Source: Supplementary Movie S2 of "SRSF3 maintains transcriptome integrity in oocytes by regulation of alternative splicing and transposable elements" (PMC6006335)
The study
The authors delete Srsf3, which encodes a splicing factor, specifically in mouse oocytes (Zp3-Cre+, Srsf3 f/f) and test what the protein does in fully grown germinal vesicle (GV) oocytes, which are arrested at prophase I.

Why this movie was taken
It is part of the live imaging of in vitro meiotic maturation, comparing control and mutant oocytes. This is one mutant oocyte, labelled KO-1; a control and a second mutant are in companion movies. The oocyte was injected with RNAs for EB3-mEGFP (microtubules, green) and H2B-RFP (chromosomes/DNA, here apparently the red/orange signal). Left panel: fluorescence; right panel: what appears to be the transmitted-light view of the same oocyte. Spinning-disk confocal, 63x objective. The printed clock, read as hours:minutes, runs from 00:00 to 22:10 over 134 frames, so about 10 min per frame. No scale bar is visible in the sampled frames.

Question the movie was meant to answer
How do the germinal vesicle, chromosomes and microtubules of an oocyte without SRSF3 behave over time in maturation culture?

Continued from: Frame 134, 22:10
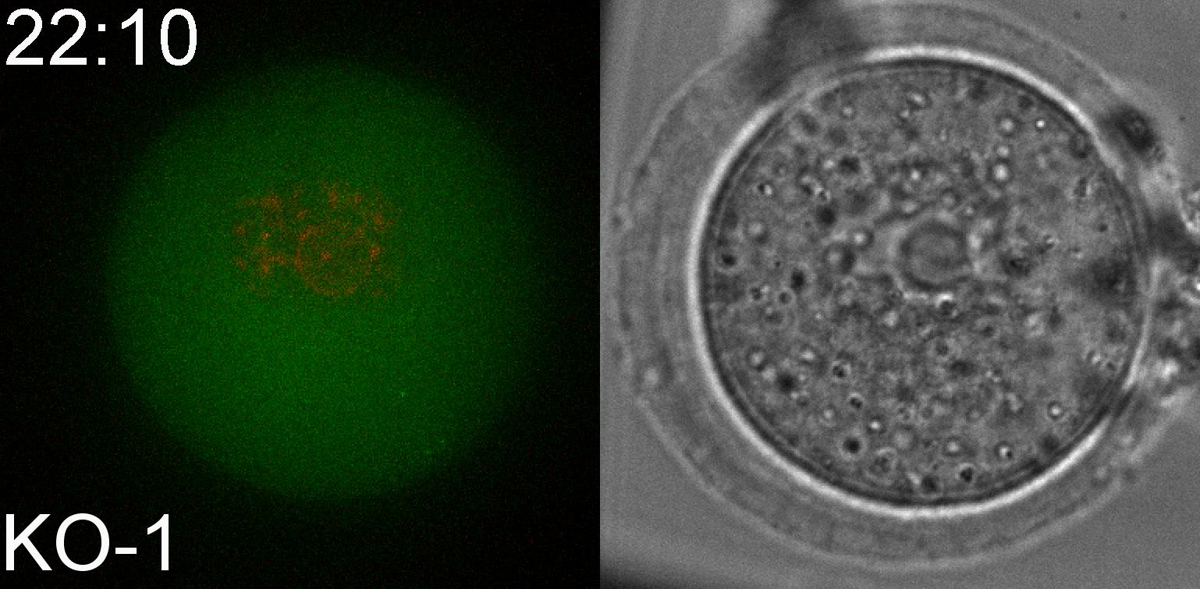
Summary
A fully grown mouse oocyte waits in prophase I with its chromatin enclosed in the germinal vesicle. In other work, CDK1-cyclin B activation drives GVBD, chromosome condensation, spindle assembly and polar body extrusion, using transcripts stored during growth. This mutant oocyte took none of those steps in 22 h 10 min. Its nucleolus, blurred by focus at times (as at 00:50), was still a single round body at the end, and EB3-mEGFP stayed about a tenth dimmer over the nucleus throughout, as expected behind an intact envelope. H2B-RFP nearly doubled in brightness over six hours, probably as injected RNA was translated, and always marked loose chromatin: peripheral clumps plus a perinucleolar ring, first nearly complete at about 04:00 and clearest from about 12:00 to 20:00. EB3 marked one bent cytoplasmic microtubule bundle. Its nucleus-facing end faded by 05:50 but flickered back (14:20 to 15:10, and at the end), while its outer arm moved to the cortex and dwindled to a few spots. No spindle formed. The smooth cortex and shifting inclusions suggest a living, blocked cell, probably with too little CDK1 activity.

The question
In this oocyte, the germinal vesicle persists, the chromatin never condenses into bivalents and microtubules never build a spindle. The nucleolus, loose H2B-RFP signal and dimmer EB3 over the nucleus show this from 00:00 to 22:10. The companion movies give the contrast. The control lost its nucleolus by 00:30, had a spindle forming by about 02:30 and extruded a polar body from 10:50. The second mutant stayed arrested until about 05:50, then lost its nucleolus and built a spindle. In other work, 83% of control oocytes pass GVBD two hours after release (PMC4616058). The movie answers the descriptive question clearly for one cell. Together the three support a failure of resumption that ranges from delay to block, but they are single cells, the clocks may not start equally long after release, and neither CDK1 activity nor splicing is measured. The dim EB3 supports an intact envelope without proving it, because the second mutant's nucleus does not show it clearly.

A useful parallel is Pabpn1: its deletion with the same Zp3-Cre also prevents GVBD, leaves CDK1 in its inhibited form, and is rescued by an activated CDK1 (PMC12199313). Whether loss of SRSF3 acts the same way is a guess; injecting that CDK1 here would test it.

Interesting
Chromatin coats the nucleolus, yet much remains outside the ring (04:00, 13:20, 22:10). This resembles intermediate configurations with a partial or complete ring and chromatin spread through the nucleus (PMC10380668). It cannot by itself explain the block, because the second mutant starts with a similar arrangement and still undergoes GVBD. SR proteins may matter here, since inhibiting their kinase SRPK1 prevents the surrounded state and lowers GVBD (PMC11982682). The H2B patch also shrinks by about a fifth from 01:40 to the end, almost all along its short axis and mostly in the first six to eight hours, while the oocyte keeps its size. Nuclear shrinkage, chromatin drawing in or tilt could explain it. Confidence is good for the ring, moderate for the shrinkage. Test with DNA and lamin staining in full z-stacks, plus EU labelling for transcription.

Vesicle-like inclusions multiply gradually, from about four hours to the end. The companion control is full of them from its first frame and matures anyway, so they are not a mark of the mutation. They could be lipid droplets or endosomes building up in culture. I am fairly sure of the increase, unsure of identity. Test with BODIPY and LysoTracker in mutants and in milrinone-held controls.

The bent EB3 bundle lasts for hours, and traces of both its ends persist to the finish. It could be an unusually stable microtubule bundle or a remnant of earlier contacts. Persistence and the outward shift of its outer arm are fairly certain; depolymerisation is less so, since the inner end brightens again. Test with acetylated-tubulin and pericentrin staining, and faster volumetric EB3 imaging.

